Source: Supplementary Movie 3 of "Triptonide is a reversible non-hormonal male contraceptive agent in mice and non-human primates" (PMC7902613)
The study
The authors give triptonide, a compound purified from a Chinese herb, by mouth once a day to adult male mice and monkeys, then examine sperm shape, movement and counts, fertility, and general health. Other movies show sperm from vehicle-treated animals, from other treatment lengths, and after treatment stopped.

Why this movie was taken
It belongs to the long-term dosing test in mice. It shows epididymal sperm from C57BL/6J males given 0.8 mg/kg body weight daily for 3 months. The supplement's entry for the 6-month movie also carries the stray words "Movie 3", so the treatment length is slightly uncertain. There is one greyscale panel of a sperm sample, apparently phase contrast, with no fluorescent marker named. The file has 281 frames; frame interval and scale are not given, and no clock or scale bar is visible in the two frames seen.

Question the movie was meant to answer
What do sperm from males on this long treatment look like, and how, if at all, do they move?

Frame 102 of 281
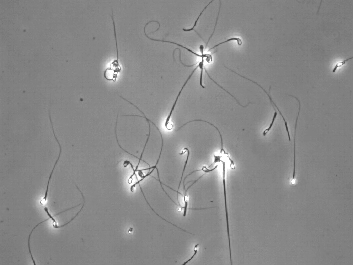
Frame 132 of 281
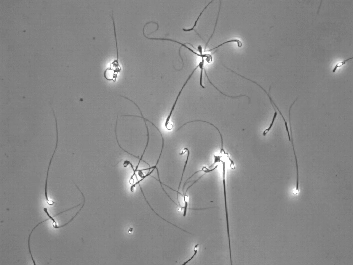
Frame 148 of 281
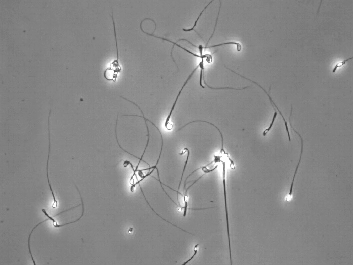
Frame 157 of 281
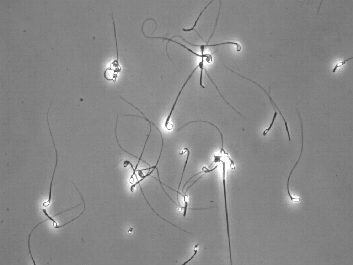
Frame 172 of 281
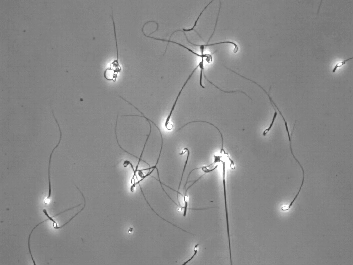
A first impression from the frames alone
Lapses delay the next bend but do not change its side: the switch keeps its memory of side, and intervals cluster near one or two half-beats. Frames: after each lapse with a straight front half (about 102-105, 129-132, 193-201, 217-225, 249-257), the next neck bend is still on the side opposite the last one. In the sampled frames the front points alternately at about 89, 113, 145, 157, 171, 183, 209, 233, 263 and 275. Gaps are about 12-14 frames during continuous beating (145-183, 263-275) and about 24-30 when a lapse intervenes, with few values between. Knowledge: dynein activity must switch between opposite sides of the axoneme. Inference: a free-running clock that missed one half-beat should resume on the same side. This cell instead seems to wait in a straight state and then fire the opposite side, like a flip-flop with an unreliable trigger. That narrows the defect to triggering rather than to dynein sliding or propagation. The notes report lapses but neither the preserved alternation nor the possible doubling. Sampling is coarse, so the doubling is tentative.

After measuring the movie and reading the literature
Sperm's skipped bends may be body rolls
One drug-treated mouse sperm seems to pause and then bend its tail to the other side, but in most pauses its head also looks turned on edge, so it may be rolling over between one-sided beats, as normal mouse sperm are known to do; this movie cannot prove the roll.

What is untested comes first: I cannot see directly whether this sperm rolls, and I did not trace a vehicle-treated cell.

The cell is the one free swimmer among mostly stuck, head-bent-back sperm. Tracing all 281 frames supports much of the first reader's timing. Fifteen strong neck bends are 10-14 or 25-28 frames apart, with 0 of 14 gaps between, and 6 of 6 long gaps end on the other side. But 29 and 39 bend to the same side, lower thresholds add weaker same-side bends and fill the gaps, and a weak bend appears inside the 249-257 lapse.

A switch that remembers its side is one reading. It assumes that the cell keeps one face to the viewer, and the head suggests otherwise. In the first reader's lapse windows the head is smaller than elsewhere (52 against 67 px, p = 0.011), and in the middle of the 6 long gaps it is smaller than in short gaps (48 against 64 px; 0 of 272 shifts match). In the Movie 4 swimmer, whose neck also straightens each cycle, head area changes far less. The other two treated swimmers I measured bend to one side only, 11 of 11 and 10 of 10 bends. A one-sided beater that rolls would appear to alternate, and a beat with the head on edge would look like a lapse. The 13-frame tick would then be a whole beat.

Several measurements disagree. Only 7 of 13 side changes show the head dipping below both neighbouring bends. Four of 15 strong bends occur with a small head. Straight-neck frames overall are no richer in small heads (p = 0.61). Head side clearly leads the neck in only 2 of 13 changes. Progress also slows in lapses, as true pauses would predict. I therefore put rolling at 55%, with arrests, the flip-flop and a passively tilting head all open.

Rolling with one-sided beats is in print for normal mouse sperm. Babcock and colleagues report orientation changes tied to the beat, straight-looking waveforms with the head perpendicular, failed rolls, and circling by non-rolling cells. The triptonide paper's text, Figs 1 and 3 and Supplementary Figs 2 and 16 give shape, motility and fertility, not waveform. By eye, its 3-month still matches the movie labelled 4 weeks, so I make no claim about duration. What might be new is only a bent-back treated sperm doing this, in one cell. Holographic imaging of head and tail together would decide.

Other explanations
1. True brief arrests, with or without rolling (about 18%). For: slower progress in lapses; no enrichment of small heads in straight frames. Against: a bend at 252-254; low head area in lapses.
2. Flip-flop with memory of side, first reader (about 12%). For: 6 of 6 long gaps end opposite; 0 of 14 gaps between clusters. Against: 29+ to 39+, weak same-side bends, threshold dependence, no alternation in 2 of 2 other swimmers. Not excluded.
3. Passive head swing or tilt with a bent neck (about 12%). For: head offset tracks curvature with zero lag. Against: large fall of head area in long gaps, lacking in the Movie 4 swimmer.
4. Video or tracing artefact (about 3%): no repeated frames; overlays good except near crossings at 13 and 53.

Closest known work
Nearest: PMC4354980 (Babcock 2014), opened, passages read. Same: free mouse sperm with asymmetric beats alternate orientation by rolling in step with the beat; waveforms look linear when the head stands perpendicular to the chamber; each beat is an attempted roll and some fail; non-rolling sperm circle. Differs: normal sperm; transitions marked by a brighter head; no triptonide, no two-cluster gaps.
PMC6023239 (Muschol 2018), opened, passages read: roll and counter-roll alternate ("chiral memory"); memory of roll direction, not bend side.
PMC11809349, abstract only: rotation makes asymmetric beats swim straight.
Two searches for paused beating resuming on the opposite side found no match in titles and abstracts.
Left as new, if the roll is right: only that a bent-back triptonide sperm may do it (1 cell).

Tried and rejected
Threshold sweep: clean pattern only at about 0.010-0.015 from the median. Clock test: weak (p = 0.035). Small-head enrichment in straight frames: null (p = 0.61). Head-side lead: mostly absent (2 of 13). My first report said the head had changed side by 66-72; measured, the offset is near zero until about 71, so this is withdrawn. Correlation of curvature size with head area is weak (r = 0.24). Head elongation too noisy; ridge contrast saturated by clipping. Second cell: 8 events, 3 of 7 pairs same-side. Movie 2 tracing after frame 90 discarded (head meets an aggregate).

